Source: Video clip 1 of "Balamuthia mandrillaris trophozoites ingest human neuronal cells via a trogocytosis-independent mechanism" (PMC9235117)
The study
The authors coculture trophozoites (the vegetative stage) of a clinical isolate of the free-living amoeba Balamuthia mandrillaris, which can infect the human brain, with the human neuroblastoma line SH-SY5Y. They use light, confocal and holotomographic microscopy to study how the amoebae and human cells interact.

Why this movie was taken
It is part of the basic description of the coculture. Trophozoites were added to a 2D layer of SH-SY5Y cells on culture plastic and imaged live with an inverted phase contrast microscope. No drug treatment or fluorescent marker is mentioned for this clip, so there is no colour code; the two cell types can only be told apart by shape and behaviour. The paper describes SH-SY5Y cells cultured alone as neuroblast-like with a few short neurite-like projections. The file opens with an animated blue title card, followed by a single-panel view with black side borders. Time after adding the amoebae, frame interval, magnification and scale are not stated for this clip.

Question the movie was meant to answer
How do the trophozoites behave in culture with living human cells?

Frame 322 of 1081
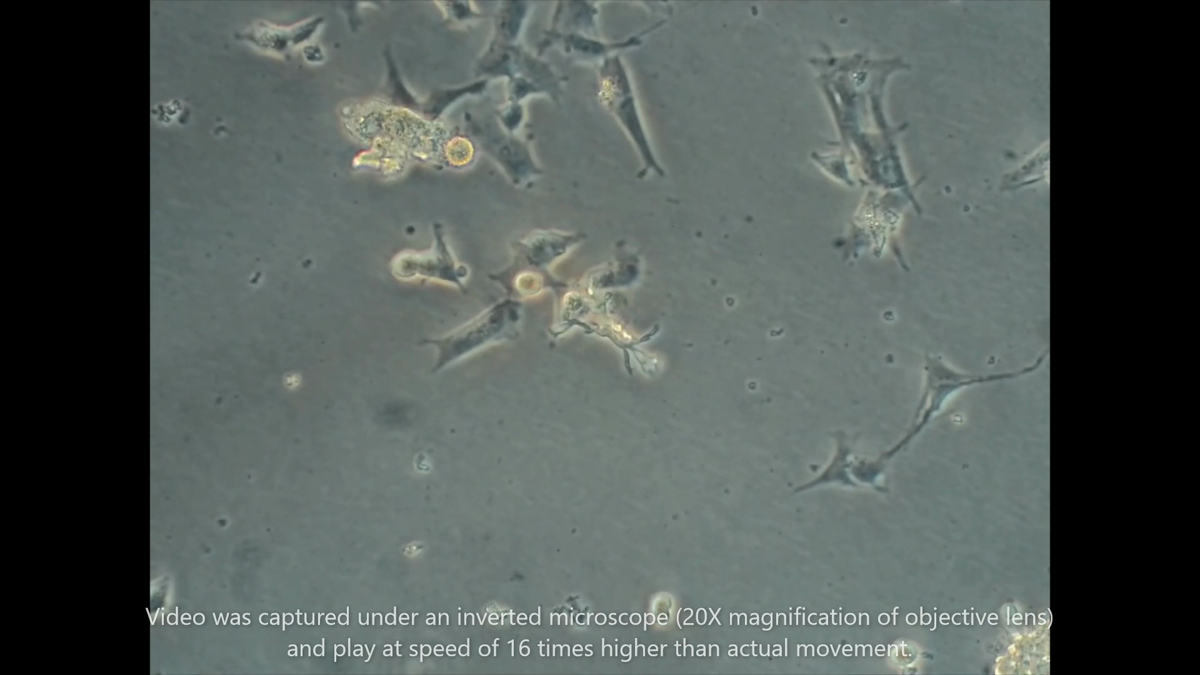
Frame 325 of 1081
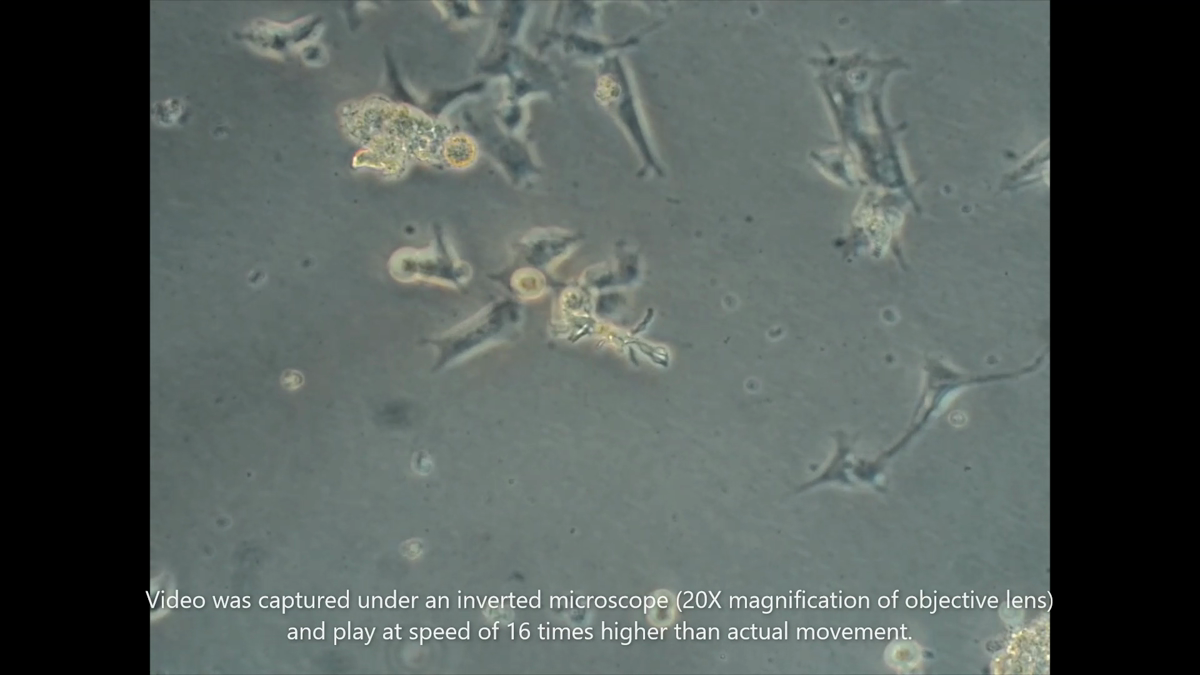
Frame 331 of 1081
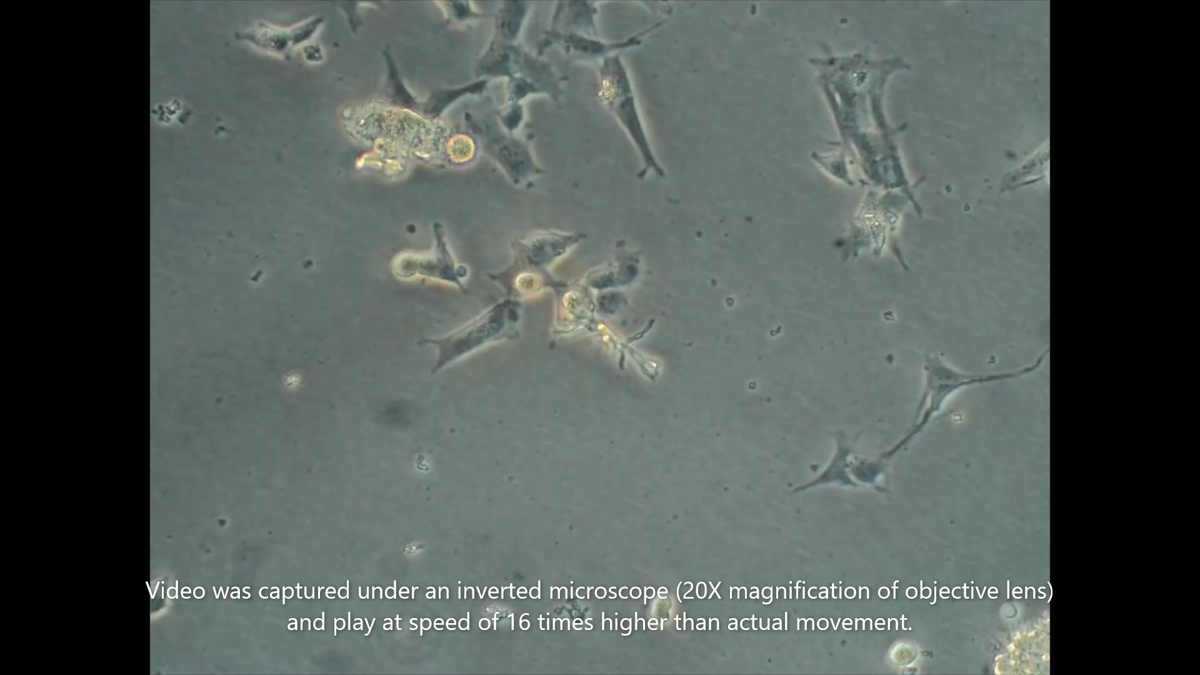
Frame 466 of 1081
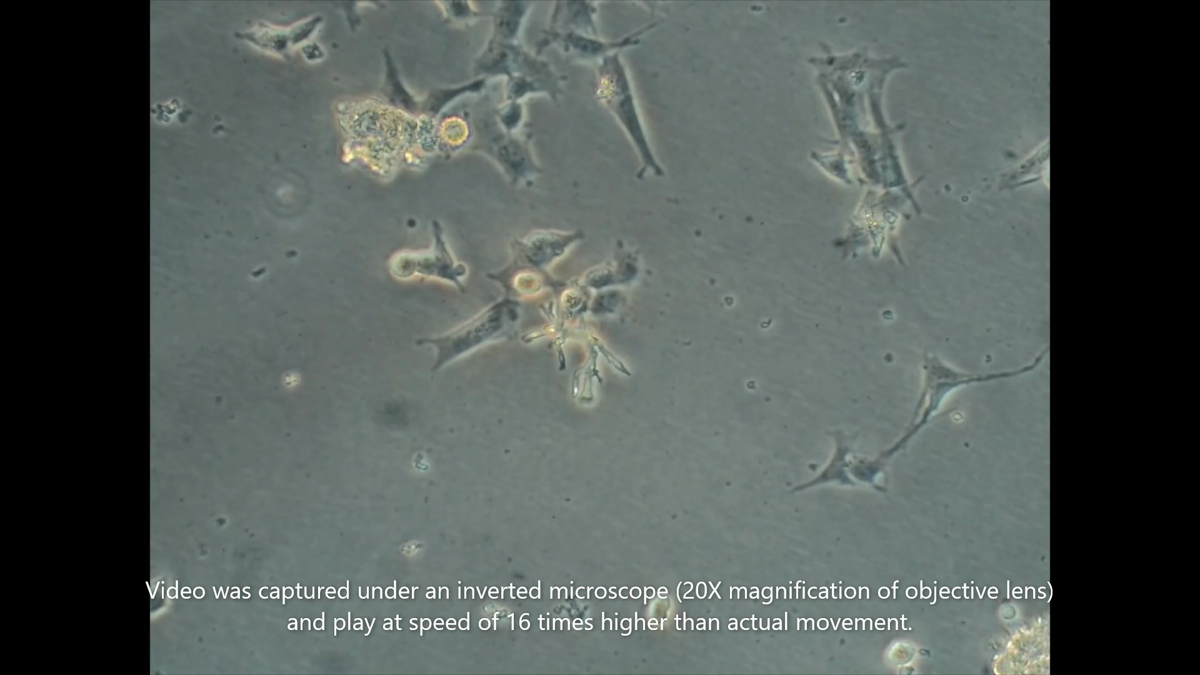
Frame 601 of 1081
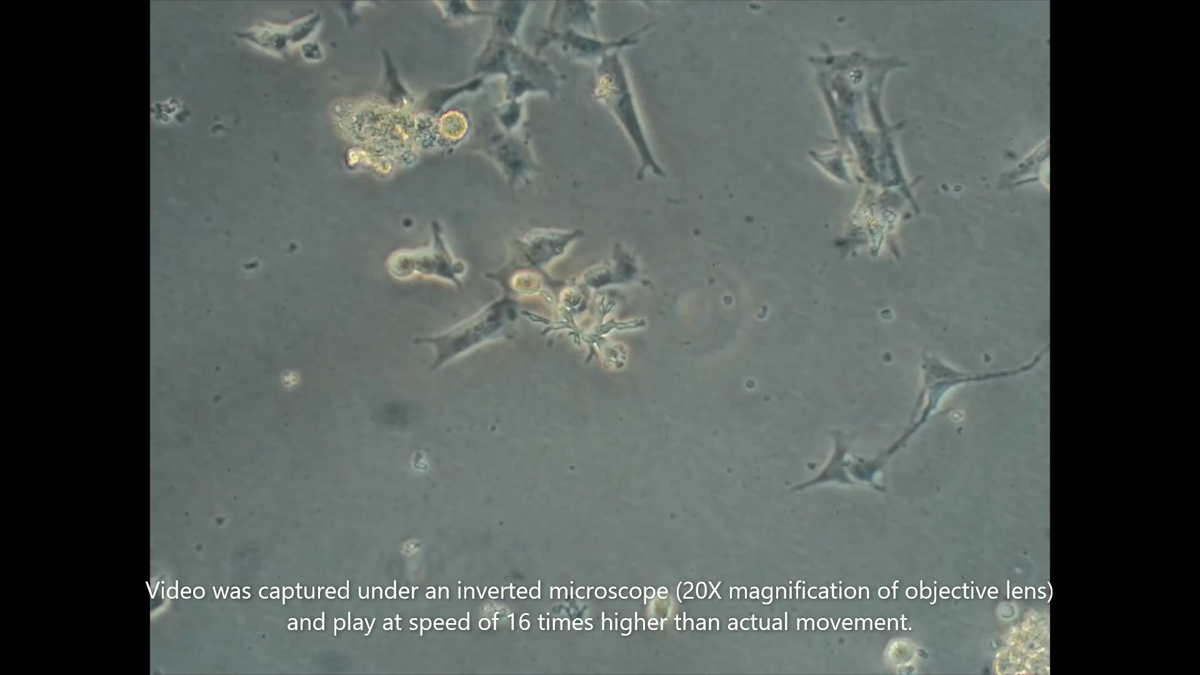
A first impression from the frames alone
The amoeba sweeps its front around one human-cell anchorage instead of travelling. Seen: the outer arm points away over bare plastic on the elongated-cell side (322-342), swings to a different side (404-527), collapses onto the group (650-711), reaches out again (742-841), then folds back into a star beside the group (957-1066). The body ends on the other flank of the group, close to where it started, although open plastic was available throughout. Inference: the contact may act as a pivot, through adhesion or local chemical cues, so that search is confined around a food source (area-restricted search). Random pseudopod switching on a sticky spot is the simpler alternative. One amoeba over minutes cannot separate these.

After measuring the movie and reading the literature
Amoeba anchored on human cells swings its arms
Over about seven minutes one branched brain-infecting amoeba stayed at the edge of one group of human cells while its arms swung from side to side and its body crept along that edge; the paper already describes this behaviour, and a single track without a control does not show that it was searching locally.

The decisive test, comparing amoebae on bare plastic with amoebae on fixed and live human cells, cannot be run: no movie opened shows an amoeba on bare plastic. The test that could be run went against confinement. The body's net shift, 52 pixels, is what a free random walk with the same steps would give (median 44, P = 0.63), and displacement keeps growing with time. Everything below concerns one amoeba followed for about 6.7 minutes (30 fps assumed).

What is seen is clear enough. After correction for a smooth drift, moving material lies just below the human-cell group in 375 of 375 sampled frames, against 0% on plastic and 2% on a still human cell. Meanwhile the free arms reach over plastic to the right, swing down, fold in at 651-711, reach out again and end to the lower left, with reversals on the way. The jumps at 693 and 969 are not cuts.

Three parts of the first account do not hold. There is no single anchorage: the amoeba touches a round cell, the neck beside its neighbour and a fine human-cell process in turn. At about 861-893 it is off the round cell and lies only at the tip of that process, within 1.4-5.7 pixels over 859-927, so unbroken touch is likely but not resolved. The process's shaft stays put, but its visible tip lengthens and returns within about 40 frames; a small tug or a change of overlap would look alike. The body does not finish where it began: it moves 41-45 pixels along the edge, about 0.6 of a body diameter. And only its distance from the edge looks bounded.

The simplest reading is an adherent amoeba creeping along the margin of its food with changing contacts while its other pseudopods extend and retract. Adhesion, feeding and any chemical cue are untested here. Area-restricted search would need the comparison with and without food made for Dictyostelium. Two other apparent cell-attached amoebae also stay put, which does not separate the two.

The source paper describes this clip in nearly the same words: the attached trophozoite 'rotated, while its pseudopods occasionally elongated and shortened'. Its Fig. 2 and Figure S1 show anchored amoebae with free arms; Figs 3 and 4 concern uptake and add no tracking. A later organoid paper reports one side adhering while branched arms stay active. What is left as new is small: in one amoeba, contacts change and the stay is not statistically a confinement.

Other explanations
1. Ordinary random pseudopod switching with no effect of the human cells, about 17% as the whole account. For: net displacement matches a free random walk (P = 0.63); contact at 859-927 is only within 1.4-5.7 px. Against: it stays at the group for 375/375 frames and y spread stays small. One cell for 6.7 min cannot exclude it.
2. Area-restricted search driven by food cues, about 4%. For: stays by food and turns often. Against: no displacement plateau, no cue manipulated, turning not compared on and off cells. Adhesion alone predicts the same picture.
3. Whole-body rotation about a twisted bridge, as the authors word it, about 3%. For: the authors' holotomography. Against: here arms are replaced and redirected rather than carried round rigidly; 2D phase contrast cannot exclude twisting in depth.
4. Stage drift, cuts or focus, about 1%: excluded by checks.

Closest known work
PMC9235117 (opened, source): nearest; same clip and behaviour in words. Left as new: only the tracking numbers and the remark that contacts change, in 1 amoeba.
PMC11218984 (opened at passages): B. mandrillaris on cerebral organoids stays active with 'multiple elongated branched structures... while one side adhered to the organoid', with a live video; same behaviour, other tissue, not tracked in those passages.
PMC9312303 (opened at passages): on neurospheroids attached trophozoites become round within 4 min and anchor; same anchoring, but branches are lost, unlike here.
PMC2729374 (opened at passages): Dictyostelium turns often and stays local with food, runs straight when starved; supplies the search concept with a food comparison; different organism, no host-cell contact.
PMC12298998 (not opened; title and opening only): live imaging of Acanthamoeba with Vero cells.

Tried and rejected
First segmentation took in static human-cell contours; replaced by masks in checks. The a check occupancy test was itself found weak at the y = 136 reference edge and was rechecked by an independent motion test with two negative controls. My earlier statement that the dark process is static and not pulled is withdrawn for its tip: shaft fixed, tip lengthens by about 8-13 px and returns. A long tether drawn out of the cell is still not supported, since a faint edge lies there at 301-327. Cuts at 693 and 969 rejected. Fixed pivot and overall confinement tested and not supported. Searches for tracked Balamuthia motility found none; older non-open papers could not be read.

